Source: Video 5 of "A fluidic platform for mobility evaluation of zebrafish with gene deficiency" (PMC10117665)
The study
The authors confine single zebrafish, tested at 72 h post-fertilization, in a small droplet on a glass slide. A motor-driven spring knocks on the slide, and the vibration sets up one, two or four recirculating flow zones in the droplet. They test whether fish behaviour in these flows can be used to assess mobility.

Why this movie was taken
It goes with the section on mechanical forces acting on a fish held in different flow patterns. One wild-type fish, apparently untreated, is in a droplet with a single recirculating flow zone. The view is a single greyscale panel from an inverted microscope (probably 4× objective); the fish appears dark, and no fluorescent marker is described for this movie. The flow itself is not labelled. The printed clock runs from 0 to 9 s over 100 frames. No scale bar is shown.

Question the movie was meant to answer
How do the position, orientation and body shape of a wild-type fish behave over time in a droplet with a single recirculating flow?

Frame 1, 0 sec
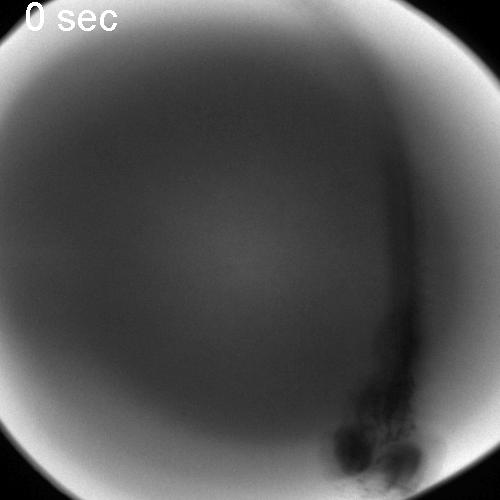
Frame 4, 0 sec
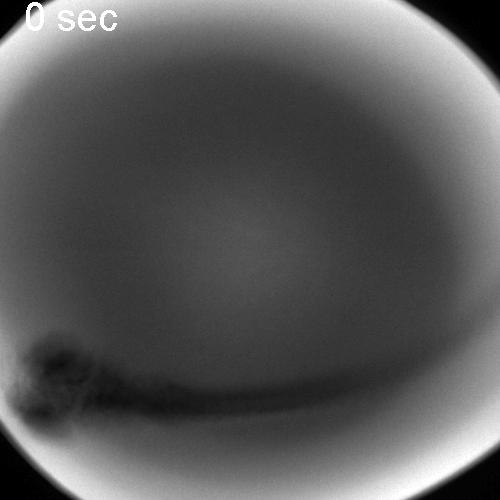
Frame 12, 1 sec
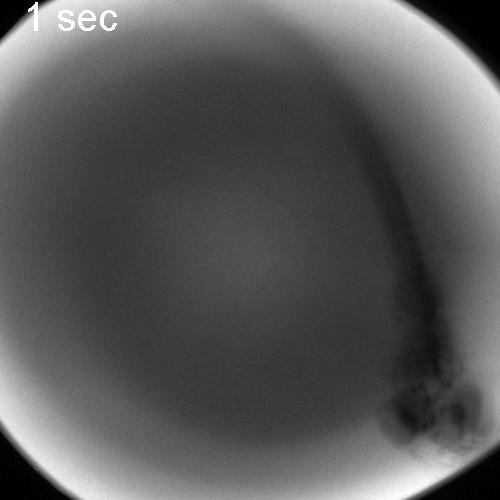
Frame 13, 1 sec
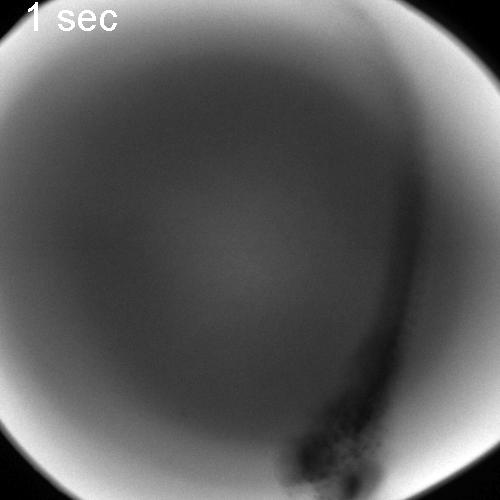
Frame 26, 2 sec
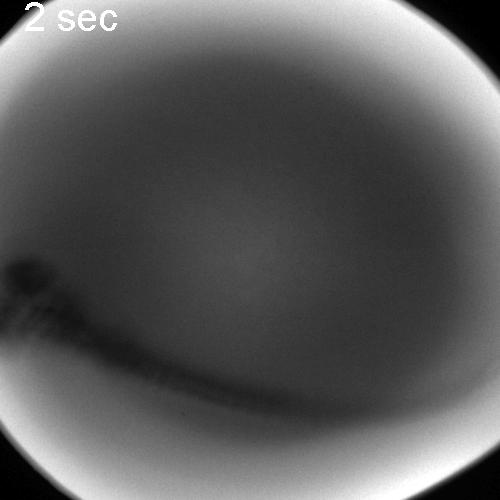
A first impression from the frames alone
Trunk shape repeats lap after lap, which argues against large-amplitude tail beating hidden between frames. Seen: at matching head positions the body nearly superimposes. In frames 77, 88 and 99 the same arc recurs with the thin tail in almost the same place, and no displayed frame shows a bend away from the droplet centre. Inference: the head moves a large distance per frame yet its pigment pattern stays resolvable in several frames, so exposure is probably much shorter than the frame interval. Each frame would then sample an arbitrary phase of any beat, and continuous 20-40 Hz undulation should scatter tail positions and sometimes reverse the bend. The notes say slow sampling could miss tail beats. Slow sampling hides beat frequency, but with short exposures it should not hide beat amplitude. This strengthens passive carriage or a held tone. It does not exclude low-amplitude beating or beating locked to the frame clock.

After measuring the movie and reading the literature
Circling fish keeps one bend, without big tail beats
One three-day-old zebrafish circling a stirred water droplet about nine times kept its body bent towards the droplet's centre in 74 of 74 readable frames, and the bend repeated within about 3 degrees, so large steady trunk beats were probably not missed between frames, although why it circles is untested.

What is missing comes first. There is one fish and one movie. No movie opened shows an anaesthetized larva in a single vortex, the exposure is not stated, and flow in this droplet was not measured. The cause of the fish's shape and motion is therefore untested.

What is seen is solid. The larva circles head first 9.2 times at 33 deg per frame. Its midline is readable in 74 of 100 frames; with the head at the top, the tail is lost. In 74 of 74 readable frames the rear trunk bends towards the droplet centre, by 32 +/- 4 deg. Nearer the head, 1 of 74 is marginally opposite. When the head returns to within 4 deg of the same place on another lap, the rear-trunk bend differs by 3.0 deg (95% 2.4-3.6; 67 pairs).

Would beating have shown? Artificial random-phase bends warped into the same frames and retraced raised this scatter to 5.7 deg at 5 deg amplitude and 10.7 at 10 deg. The warp over-bends somewhat, so I put the limit at 5-8 deg. Sampling was not locked to the vibration: the droplet's own shape oscillation appears at all phases and does not predict bend. Exposure was probably short, since pigment spots stay narrow while the head moves about 129 px per frame. Haloed eyes in some frames and a slower autocorrelation decay along the motion leave some doubt.

Several results go the other way. Towards the tail (400-460 px) scatter is 5.8 deg (3.2-8.0), with no control result there and no tip measurement, so small tail beating is allowed. Bend also varies with orbital position. Most important, supplementary Fig. S2 lists single-vortex flows of about 0.3-0.8 mm/s, whereas this head moves at roughly 7 mm/s if the larva is about 3.4 mm long. Fig. S2 gives averages and excludes clearly deforming droplets, so the gap is not decisive, but it weakens passive carriage. Low-amplitude swimming along the edge remains open.

The reader's narrow claim, that large tail beats are not hidden between frames, is supported for the trunk. The wider one, that this strengthens passive carriage or held tone, is only partly supported.

The source paper draws this C-shape as a passive object in Figure 2B and cites the movie, without measuring shape. Related work rotates anesthetized larvae or films free 3-day swimmers with strong undulation. What is new is a modest measurement: how closely one fish's bend repeats, and a limit on its trunk beating.

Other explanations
1) Active low-amplitude swimming along the droplet edge (below about 5-8 deg, or in the tail tip or unreadable top sector): about 30%. For: head-first travel, apparent speed well above the paper's single-vortex flow, looser distal segment 5.8 deg. Against: no reversal or large scatter in the measured trunk.
2) Held turn or tonic bend while being carried: about 20%. Not separable from passive bending here.
3) Large continuous beating blurred by a long exposure: about 7%. The paper's ~50 ms is for fluorescence; pigment spots are resolved here. For it: haloed or blurred eyes in some frames, unexplained.
4) Large beating phase-locked to the frame clock: about 1%; vibration is sampled at all phases.
5) Short bouts inside one frame interval: possible. Frame 39 is the largest bend residual (+9 deg) and head steps near frames 39-40 are also large (3.9 SD is the largest step residual, at frame 3). I read these as head-tracking error near the field edge, not proven.
6) Duplicate or spliced frames: excluded.

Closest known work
Nearest is the source paper, PMC10117665 (opened): same experiment and C-shape, as a passive mechanical model in Figure 2B. New here: only the measurement of how closely the bend repeats and the upper limit on trunk beating in one fish.
PMC7892888 (passages opened): acoustic vortex rotates 5 dpf larvae about once per second, but anesthetized and about another plane; no test of tail beating.
PMC7481021 (passages opened): 3 dpf larvae swimming with strong undulation, an example at 69 Hz; no vortex carriage.
PMC3343021, PMC4763089 (search abstracts only): larval rheotaxis in currents.
No paper found measuring undulation of an untreated larva in a single droplet vortex; the search covers only titles and abstracts of open papers.

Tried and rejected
Duplicates or splices: none. Bend driven by droplet vibration phase: no. Drift of bend over the movie: weak, r -0.11 to -0.16. Harmonic fit to all frames: poor (LOO R2 -0.09 to 0.15) because of failed top-sector traces, so limited to head angle <255 deg. Axis autocorrelation for blur: slower decay along the motion (0.65 vs 0.43 at 9 px), which by itself would fit some motion blur but is confounded by head anatomy; replaced by the spot test. Video_7 blob solidity as a bend control: too coarse at about 50 px per fish.

